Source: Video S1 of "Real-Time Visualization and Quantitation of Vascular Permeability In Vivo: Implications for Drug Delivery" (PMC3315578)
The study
The authors use living chicken embryos grown without shells to image the chorioallantoic membrane (CAM), a thin vascular membrane, and develop a way to measure vascular permeability over time with fluorescent dextrans.

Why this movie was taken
It compares embryos given PBS (vehicle control), VEGF or PEP (a 37-amino-acid fragment of IL-2) systemically. Red is 158 kDa TRITC-dextran, similar in size to an antibody, injected into a CAM vein. Columns, left to right: PBS, VEGF, PEP, each a different embryo. Top row: raw images. Bottom row: the same fields with the first image subtracted, so these panels start black by construction and show signal gained since then. Upright epifluorescence; the methods describe maximum intensity projections of image stacks, corrected for drift. One image every 15 min, printed clock 0 to 3 h; time 0 is 5 min after dextran injection. No tumour is mentioned for this movie. Scale not given.

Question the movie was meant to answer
How does the distribution of the dextran between vessels and surrounding tissue behave over time under each treatment, and does it differ between them?

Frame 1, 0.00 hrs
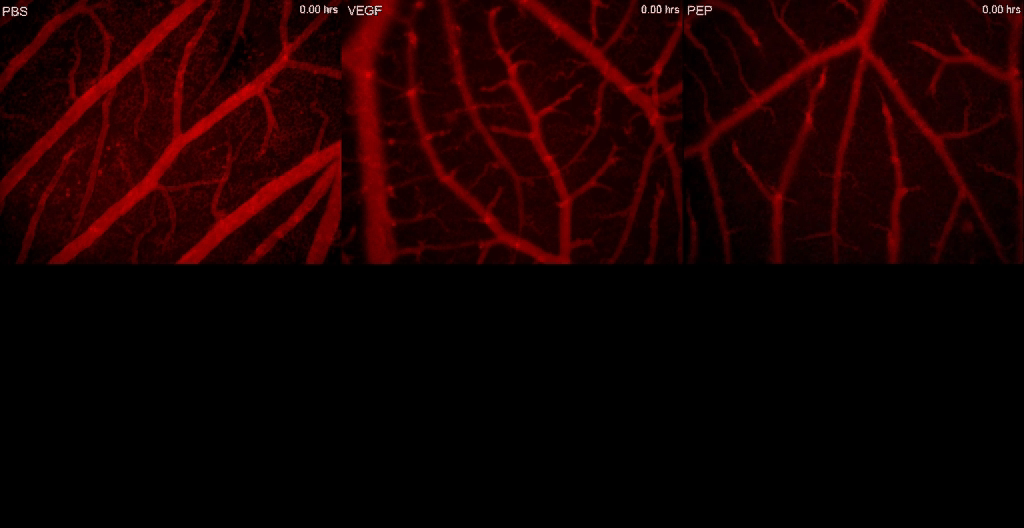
The chorioallantoic membrane is the chick embryo's respiratory organ: branching arteries and veins feed a dense, nearly flat capillary plexus beneath the surface epithelium, where gas exchange takes place. Endothelial cells line all of these vessels. Their junctions and surface coat let water and small solutes cross but hold back large plasma molecules, so 158 kDa dextran should cross a resting wall slowly. In other systems, VEGF signals through VEGFR2 to loosen VE-cadherin junctions and stimulate vesicular transport. PEP, the IL-2 fragment, is thought to raise permeability partly through nitric oxide. The experiment asks whether either one speeds the dextran's passage into the stroma.

Five minutes after injection, the circulation has already distributed the dextran through the vessel trees of all three embryos, and most of it is still in the plasma. Trunks and side twigs are sharply outlined against dim tissue, with no obvious plumes around them. Many twigs fade out, probably where they join the plexus, so the faint glow between vessels may be plasma in capillaries as well as early leak. That glow is brighter and more speckled in the PBS embryo, so the baselines differ. The black subtraction panels therefore say nothing yet about barrier function; each embryo must be judged against its own start.

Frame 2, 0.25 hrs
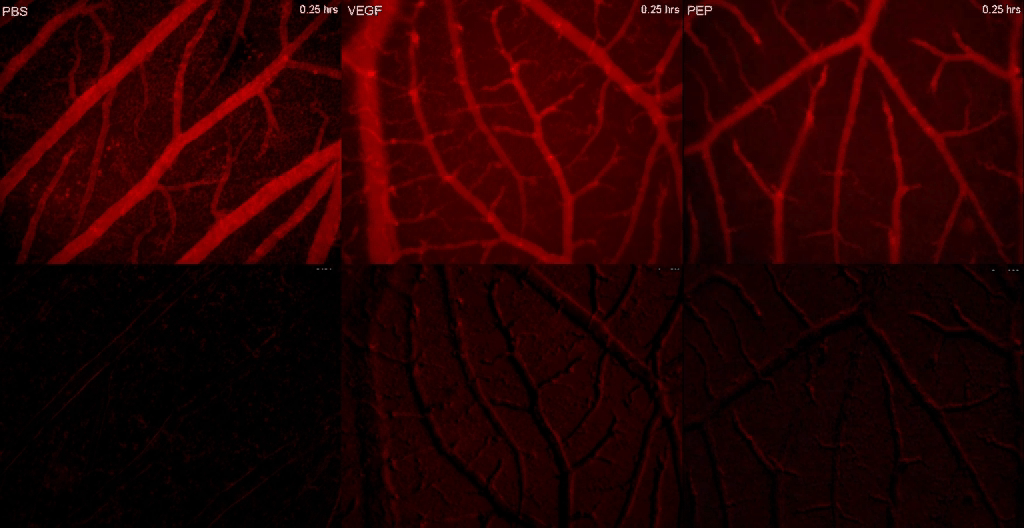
The walls of the VEGF- and PEP-treated vessels are probably already letting dextran into the stroma, while the PBS embryo largely retains it. Within 15 minutes, the tissue between vessels has brightened across the whole VEGF field and more weakly in PEP; the PBS subtraction shows only scattered specks and thin vessel edges.

The gain is broad and even, without plumes along the trunks. That points to the capillary plexus, whose large exchange surface lies close to all of this tissue, as the likely main source. Junction loosening or vesicular transport could act this fast; growth of new vessels could not, and the branching pattern is unchanged. Widened or better-perfused capillaries holding more labelled plasma could also add to the glow, so one interval does not prove leak.

The trunks stay bright in the raw views, so plasma still holds much dextran. Their paired dark and bright edges in the subtraction mostly reflect slight tissue displacement, not local loss or leakage.

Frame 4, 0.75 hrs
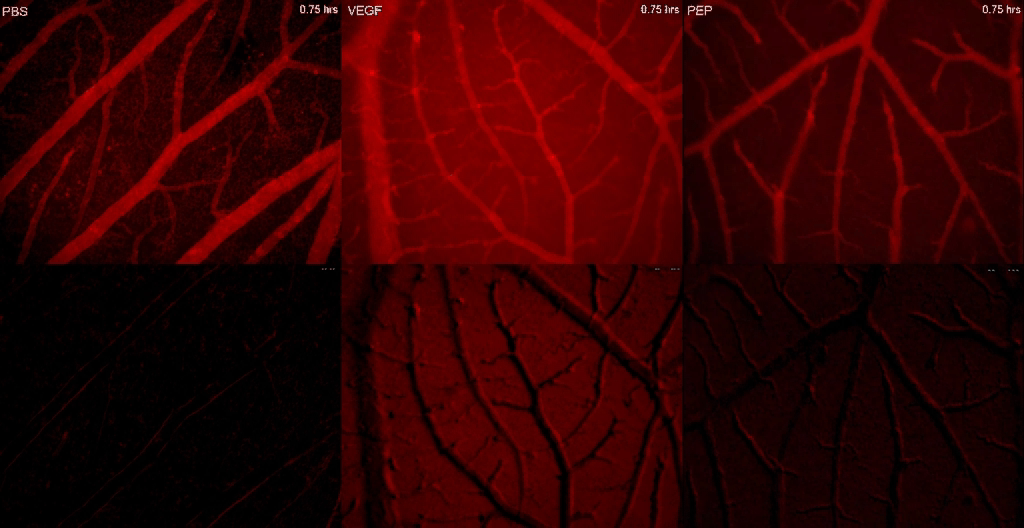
VEGF-treated vessels are now losing dextran to the stroma faster than it is cleared. The tissue between them keeps brightening, more steeply in the second 15 minutes than the first, and the finer twigs lose contrast against it. Continued accumulation favours leak over capillary widening, which should level off once the capillaries have filled, though perfusion could still be rising. The gain remains even, fitting release across the plexus and short-range spread through the stroma. The trunks look dark in the subtraction mainly by comparison: they have gained less than half as much as the tissue, and part of that gain is probably stromal glow above and below them. Their brightness above the surrounding tissue has fallen to about 70% of its start, as expected if plasma is losing dextran.

PBS vessels still largely retain the tracer, with no broad tissue gain; thin gains along both sides of the trunks suggest slight widening. The PEP stroma keeps its early gain but adds little, while its trunks now stand out about 15% less above the tissue. PEP leak therefore remains possible but slow or small, and capillary filling could still explain the first stromal gain.

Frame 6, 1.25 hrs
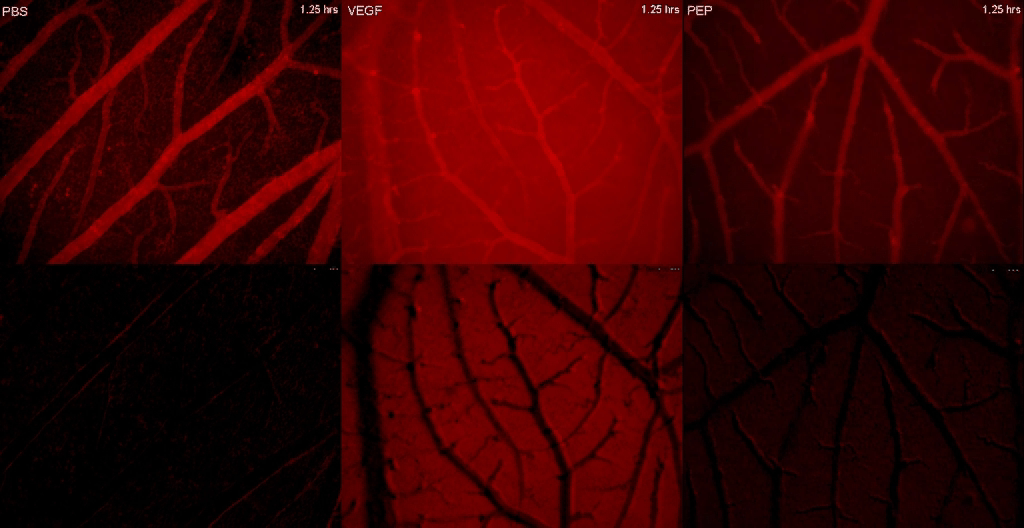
VEGF-treated vessels are still leaking, and the stroma now holds so much dextran that vessel and tissue signals are converging. The tissue between vessels brightens further, mostly in the second half of this interval, and many fine twigs sink into the glow. A gain still climbing more than an hour after injection is hard to explain by capillary filling alone, so sustained leak across the plexus is the better reading.

The VEGF trunks now rise above the tissue by only about 30% of their starting contrast. The two widest give back part of their earlier gain, while the narrower central trunks and the stroma still brighten. Falling plasma dextran probably drives the general loss of contrast; the unevenness suggests that depth or a local focus change also contributes, perhaps through tissue swelling.

PBS vessels still hold most of their tracer. PEP trunks are losing dextran: they dim in the raw view and their contrast is down by about 30% since the start. Their sharpness has not changed and the tissue has hardly moved in this interval, so neither focus nor displacement explains the loss. PEP tissue holds its small early gain with little increase, so the lost tracer is not piling up here.

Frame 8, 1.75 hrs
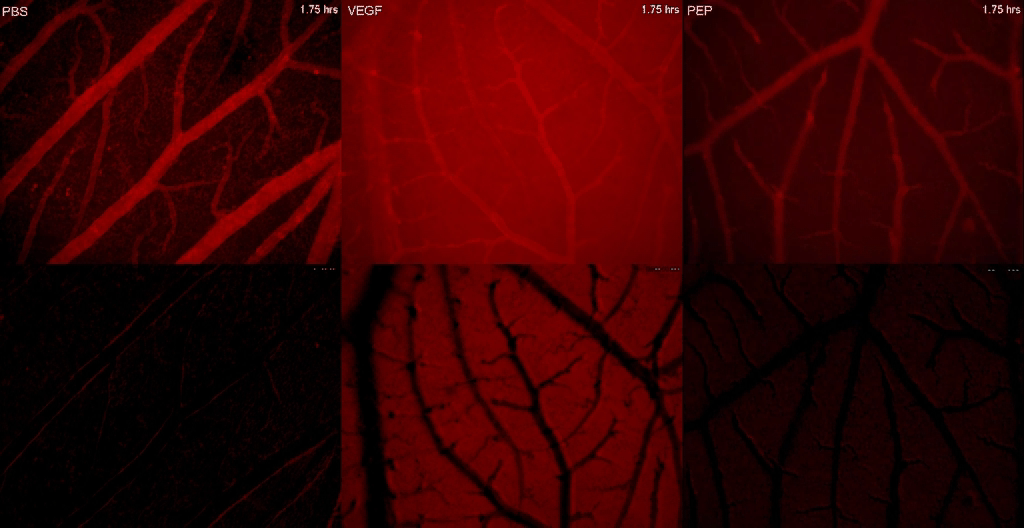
The VEGF embryo has probably moved from rapid stromal loading to a near balance between dextran entry and removal. Its tissue glow stops climbing and dims slightly, while the vessels fade further into it, to about 20% of their starting contrast. With less dextran left in plasma, the gradient driving leak shrinks, and lymphatic drainage or spread into deeper tissue could match what still enters. This plateau therefore does not show whether endothelial junctions have resealed. In mouse ear skin, leak after a local VEGF injection ends within about 12 minutes (PMC6048163), so closure is a real alternative.

The PEP embryo's plasma loses dextran fastest in this interval: its trunks fall to about half their starting contrast, and their silhouettes in the subtraction are fuller, with fewer bright displacement edges. Yet the surrounding stroma gains nothing more, so the tracer may be leaving through other vascular beds, or being cleared from this tissue as fast as it leaks.

PBS trunks stay bright over dim tissue, showing largely continued retention, although their contrast has slipped by about 15%. That slow loss could be clearance, minor leak or bleaching.

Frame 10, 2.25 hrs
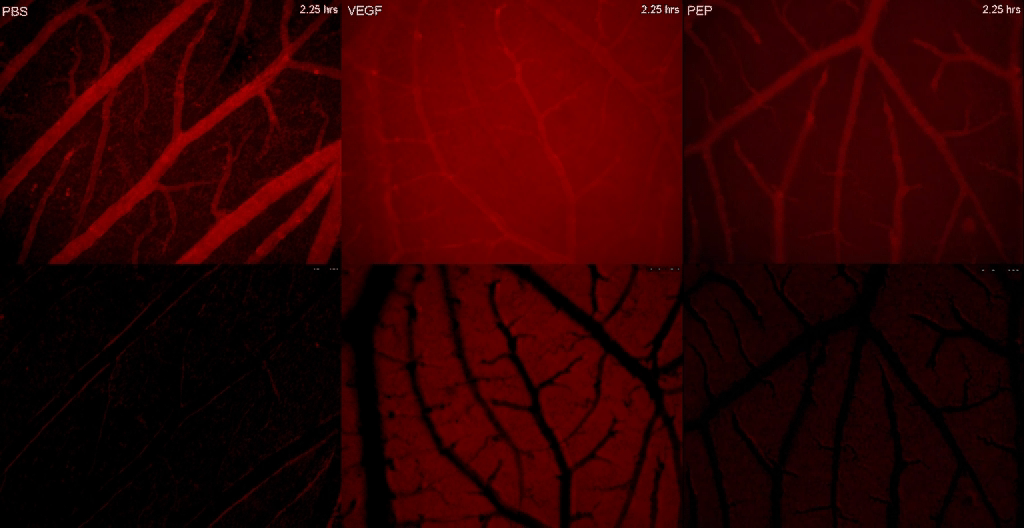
The VEGF-treated membrane shows less stromal dextran signal than before, but net loss from the stroma is only one reading. The tissue between vessels dims by about 13%, almost all of it in the first 15 minutes, then nearly levels off far above its starting value. Trunks and tissue step down together, so a focus or illumination change could contribute. If the loss is real, lymphatic drainage, spread into deeper tissue or uptake by stromal cells could remove the tracer; the frames cannot separate these, nor show whether the junctions have resealed. Meanwhile the trunks and twigs lose still more contrast, consistent with plasma too depleted to resupply the stroma.

PBS trunks remain bright, with no broad tissue gain. They are a poor control for bleaching in VEGF stroma, because flowing blood renews their fluorophore while stromal dextran stays exposed. PEP tissue keeps its small gain and even edges upward, which gives some evidence against bleaching if illumination was similar, although continued leak could mask it. PEP trunks go on losing dextran, more slowly than in the previous half hour, and now stand above the tissue by about 43% of their starting contrast.

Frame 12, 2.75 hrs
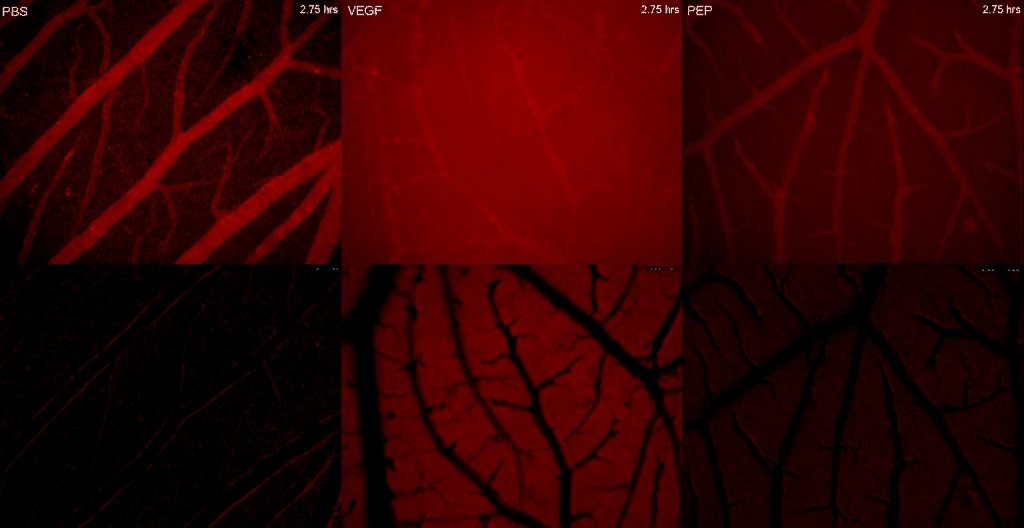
The VEGF-treated membrane holds a large stromal pool of dextran, and the earlier dimming of that pool has reversed: the tissue glow rises by about 6% over this half hour. Clearance has therefore not emptied the stroma. Slow residual leak could add tracer, but the vessels have little left to supply, so a focus or illumination change is at least as likely a cause of the small rise.

Vessels continue to merge into that glow: the wide oblique trunk and several side twigs are almost lost, while the central trunk remains faintly brighter than its surroundings. Continued plasma depletion would shrink this contrast, but the uneven fading again suggests that depth or focus contributes. A 158 kDa tracer probably lingers because the stroma drains large molecules slowly.

PBS vessels still hold most of their dextran. Their thin gains in the subtraction run along both sides of the trunks, which are now about 15% wider than at the start; modest dilation probably explains this better than displacement, though it could also include tracer at the wall. PEP trunks keep dimming, to less than 40% of their starting contrast, while its stroma keeps its weak gain, so local accumulation remains far below that in VEGF.

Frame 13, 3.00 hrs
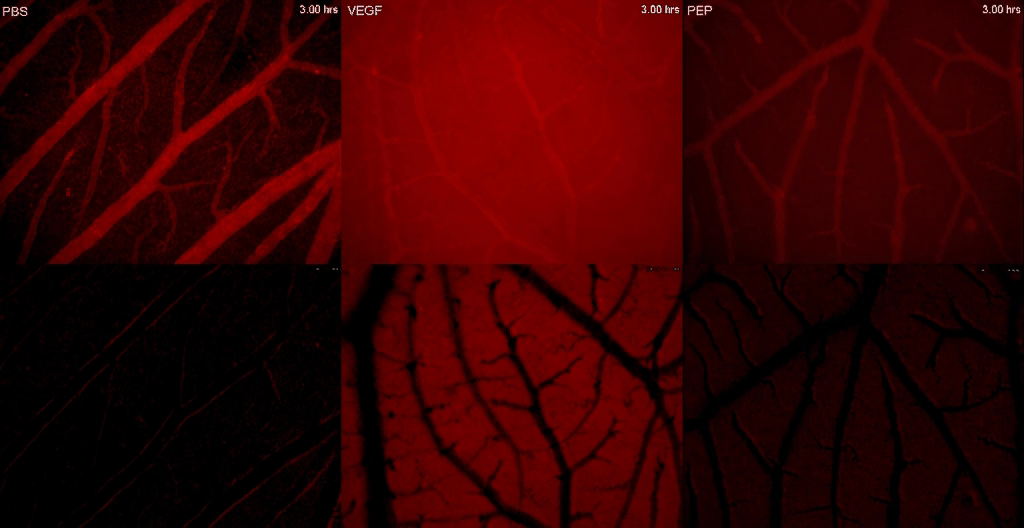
The VEGF-treated membrane ends the movie with its stroma still loaded with dextran and no sign of net clearance. Its tissue brightens by about 9% in 15 minutes, back close to its highest level. The trunks brighten by a similar proportion but gain no contrast against the tissue, so plasma has not refilled. A rise this quick from nearly depleted vessels is better explained by focus or illumination than by renewed leak, and the same uncertainty applies to the earlier dip. The wide oblique trunk stays nearly lost.

PBS vessels still hold about 80% of their starting contrast, and their stroma shows no broad gain; it is slightly dimmer than at the start. PEP trunks dim again over a weak tissue gain and now keep only about a third of their starting contrast, so dextran leaving that circulation has not built up much here.

Over three hours, VEGF drove rapid stromal loading that then levelled off. PEP produced a small stromal gain but a large, progressive loss from its trunks, and PBS changed little. With one embryo per treatment, these differences are illustrative, and the plateau cannot show whether junctions resealed.

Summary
Endothelial cells of the chorioallantoic membrane normally hold large plasma molecules inside the arteries, veins and respiratory capillary plexus. At 0 h, all three embryos carried most of the 158 kDa dextran in plasma, with sharply outlined vessels over dim stroma. The PBS embryo largely kept that state: its trunks lost about 20% of their contrast in 3 h, its stroma showed no broad gain, and its trunks widened slightly. In the VEGF embryo, stroma brightened by 0.25 h and climbed in uneven steps to a peak at 1.25 h, about four times its start, while trunk contrast fell to about 30%, then below 10% by 3 h. From 1.25 h its stromal signal stayed high, dipping to about 2.25 h and recovering by 3 h; focus or illumination may explain both. The plateau may reflect a shrinking plasma-to-tissue gradient with slow removal, or resealed junctions. In mouse ear skin, VEGF leak ends within about 12 minutes of a local injection (PMC6048163). The PEP embryo's stromal glow roughly doubled, mostly by 0.25 h, while its trunks lost contrast progressively, clearly by 1.25 h, ending at about a third. The speed fits opened junctions or vesicular transport better than new vessel growth, but the movie shows neither mechanism. Capillary filling may contribute to the first gains.

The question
Partly answered. Within these embryos the distributions differ clearly. PBS trunks stay about 3.5 times as bright as tissue throughout. In VEGF this ratio falls from about 3.6 to 1.8 by 0.75 h and 1.1 by 1.75 h, with stroma still loaded at 3.00 h. In PEP it falls from about 4.3 to 2.7 by 0.25 h through an early tissue gain, then to 1.5 by 3.00 h mainly through vessel loss. VEGF leak is well supported. PEP plasma loss is well supported, but leak into this stroma is only suggested. One embryo per treatment, unequal baselines and possible focus changes prevent a general ranking or a permeability value, and clearance is not separated from leak.

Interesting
VEGF stroma fills evenly, as much near trunks as far from them, which suggests leak across the capillary plexus. Confidence is moderate, because rapid spread or out-of-focus light could hide local sources. Faster confocal imaging with an endothelial label during the first 15 minutes would test it.

PEP trunks lose about two thirds of their contrast, most of it without a matching stromal rise here. Dextran may be leaving through other organs' vessels, or draining from this membrane as fast as it leaks. Confidence is high for the dimming, because vessel width and sharpness stay constant, and low for the cause; bleaching may contribute. Serial blood samples and dextran measurements across embryonic organs would separate these.

PBS trunks widen by about 15% as they dim, with both edges moving outward, while PEP trunks do not widen. Mild dilation is the likely reading, though tracer collecting at the wall is possible. Confidence is moderate for the widening and low for the cause. Flow imaging with a wall label would test it.

The specks between PBS vessels fade largely in step with the vessels. A few of the brightest stay in one place for 3 h and others vanish, some within 15 to 30 minutes. The lasting ones may be dextran in resident or attached cells, not in flowing blood. Confidence is low; co-labelling macrophages and endothelium would help.

